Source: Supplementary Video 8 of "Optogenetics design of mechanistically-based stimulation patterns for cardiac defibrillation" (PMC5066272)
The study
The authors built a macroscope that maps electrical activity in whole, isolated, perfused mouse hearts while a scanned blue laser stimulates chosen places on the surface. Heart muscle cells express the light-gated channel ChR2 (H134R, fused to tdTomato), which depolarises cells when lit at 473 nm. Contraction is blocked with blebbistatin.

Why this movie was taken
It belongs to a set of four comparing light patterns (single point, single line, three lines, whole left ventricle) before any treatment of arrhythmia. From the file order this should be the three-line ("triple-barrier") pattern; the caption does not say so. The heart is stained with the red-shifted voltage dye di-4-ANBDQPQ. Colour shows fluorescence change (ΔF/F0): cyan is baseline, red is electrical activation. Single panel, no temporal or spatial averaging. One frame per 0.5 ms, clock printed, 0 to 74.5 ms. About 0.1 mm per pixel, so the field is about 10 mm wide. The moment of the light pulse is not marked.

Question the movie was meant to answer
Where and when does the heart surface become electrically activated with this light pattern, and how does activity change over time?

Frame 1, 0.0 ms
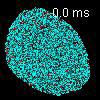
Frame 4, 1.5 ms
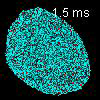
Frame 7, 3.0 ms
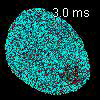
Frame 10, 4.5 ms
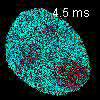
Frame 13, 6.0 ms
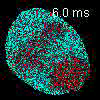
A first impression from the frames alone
A nominal three-line light pattern starts activation at three separate foci, not along three lines. The dye shows a patch near the presumed apex (faint at 1.0-1.5 ms, distinct by 2-3 ms), a second on the lower-left flank at about 4 ms, and a third in the upper middle that is secure by 6 ms. Resting tissue separates the apical and left-flank patches at 4.5 ms, so a surface wave from the apex cannot have started the second. An evenly lit line should fire along its length. Inference: each line may reach ChR2/sodium-channel threshold first at its best-lit, best-expressing or least electrically loaded spot. Purkinje breakthrough of a natural beat could also give separate foci. If light is the cause, the effective source differs from the drawn pattern, which matters for designing defibrillation patterns. The pattern is identified only from file order and the pulse is unmarked.

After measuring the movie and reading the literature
Three light lines start three waves, as drawn
When three short lines of light are drawn on a mouse heart, electrical activity starts in three separate patches near those lines; the paper already maps this, and one noisy beat cannot tell whether each wave began at a spot or along a line.

What could not be tested comes first: the pulse time is unmarked, there is one beat, no light-off beat is proven to be from this heart, and there is no map of irradiance or ChR2. Cause is therefore inferred from pattern and controls, and a hot-spot mechanism is untested.

The sighting is real. All 3 patches clear noise: apex at 2.0 ms, left flank at 4.0 ms, upper middle at 4.0-4.5 ms. They stay separate until 5.5 ms, and tissue between them activates later (5.6-7.3 ms) than they do (3.0-4.6 ms). The speed needed from apex to left far exceeds the paper's 0.5 mm/ms, so these are independent starts.

Light is the likely cause. The supplement states three lines. Fig. 3 draws a line near each of the 3 patches and maps the same 3 early regions. Random positions match as closely in under 1% of draws. Still, only 1 of 3 patches is within 0.5 mm of its drawn line; the others are 0.6 and 1.0 mm away. In Videos 6 and 7, with matching outlines, the start moves to the point or line drawn and the apex is late. Video 3, lit at the apex, starts there alone. None of 5 other movies starts from these three patches. Sinus Video 1 starts as a broad lower-left to apical sheet, but may be another heart, and its early apex leaves apical fusion open.

"Foci, not lines" cannot be decided. The lines are 1.5-1.75 mm long, comparable to the published mouse space constant of 0.6-1.1 mm (PMC11870084). With noise, modelled even lines and points give overlapping shapes. The left patch looks line-like at 4.0-4.5 ms; the apex becomes rounder than the even-line range; the upper patch falls on both sides at different frames. The known line in Video 7 begins mildly elongated and becomes round. A cruder simulation favoured spots, but it fails on that known line.

The apical lead over the left and upper sites is 0.2-2.7 and 0.8-2.7 ms across region sizes; upper against left is not secure. The scanner spends 0.1 ms per line, so scan order is an unlikely cause. The lead is visible in Fig. 3 without comment.

Verdict: a correct observation already plotted by the authors, with an undecided reading. Averaged maps with marked pulses at several irradiances would decide it.

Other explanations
1. Each line fires first at one best-lit, best-expressing or least loaded spot (first reader). For: apex is round from 3.5 ms and below the even-line range at 4.0 ms; the left patch is ~1 mm from its line. Against: the left patch is elongated along its line at 4.0-4.5 ms (2.2, 2.7); the known line in Video 7 also becomes round by 10 ms. No irradiance or ChR2 map, so untested. About 35% for at least one line.
2. Purkinje breakthrough of a natural beat. For: pulse unmarked, no ECG. Against: caption; sinus Video 1 starts as a broad lower-left to apical sheet with the upper site about 4 ms late (8.9 against 4.8-5.0 ms), but its outline differs (overlap 0.91), so it may be another heart. About 5%; sinus fusion at the apex alone about 10%, since the apex is early in Video 1.
3. Apical wave reaching the left flank: excluded by speed and intervening resting tissue.
4. Codec or noise artefact: under 2%; patches grow over many frames and match Fig. 3.
5. Scan order causing the stagger: 0.1 ms per line is too short if Methods were followed.

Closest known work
PMC5066272 (opened): same recording, already plots the three early regions. Not discussed: spot versus line, and the apical lead.
PMC11870084 (opened, passages): patterned light in ChR2 mouse hearts; space constant ~1.1 mm along and ~0.6 mm across fibres, comparable to these line lengths; discusses source and sink. In the passages read, it does not map onset under suprathreshold lines.
PMC6117584 (opened, passages): same group, real-time patterned stimulation, multi-site stimulation discussed for larger animals.
PMC6481051 (opened, passages): software for that system, apical stimulation.
PMC8490461 (opened; search words gave no match, so not read).
PMC8787046, PMC6277892: seen in search only.
Left as new: at most the unremarked stagger in one beat.

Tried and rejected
A simulation of instant firing along a line and fixed-speed spread gave median elongations of 6-13, far above the whole-window values here (1.24, 1.76, 1.06) and thus favouring spots. I gave it little weight because it omits electrotonic spread and the known line in Video 7 also gives only 1.1-1.9 there. The electrotonic model without noise gave 1.2-2.2 at comparable sizes and, with noise, wide overlapping ranges. My first draft read this as 75% that no hot spot is needed; the apex and upper values below the line range do not support that confidence, so I withdraw it. The model is isotropic with assumed constants. No single rigid alignment fits drawn lines to patches (drawn separations about 43, 43, 35 px; patches 33, 47, 43). Line coordinates were read by eye from a 700-px figure, error about 2 px. A check failed and a check stopped early; both rerun.

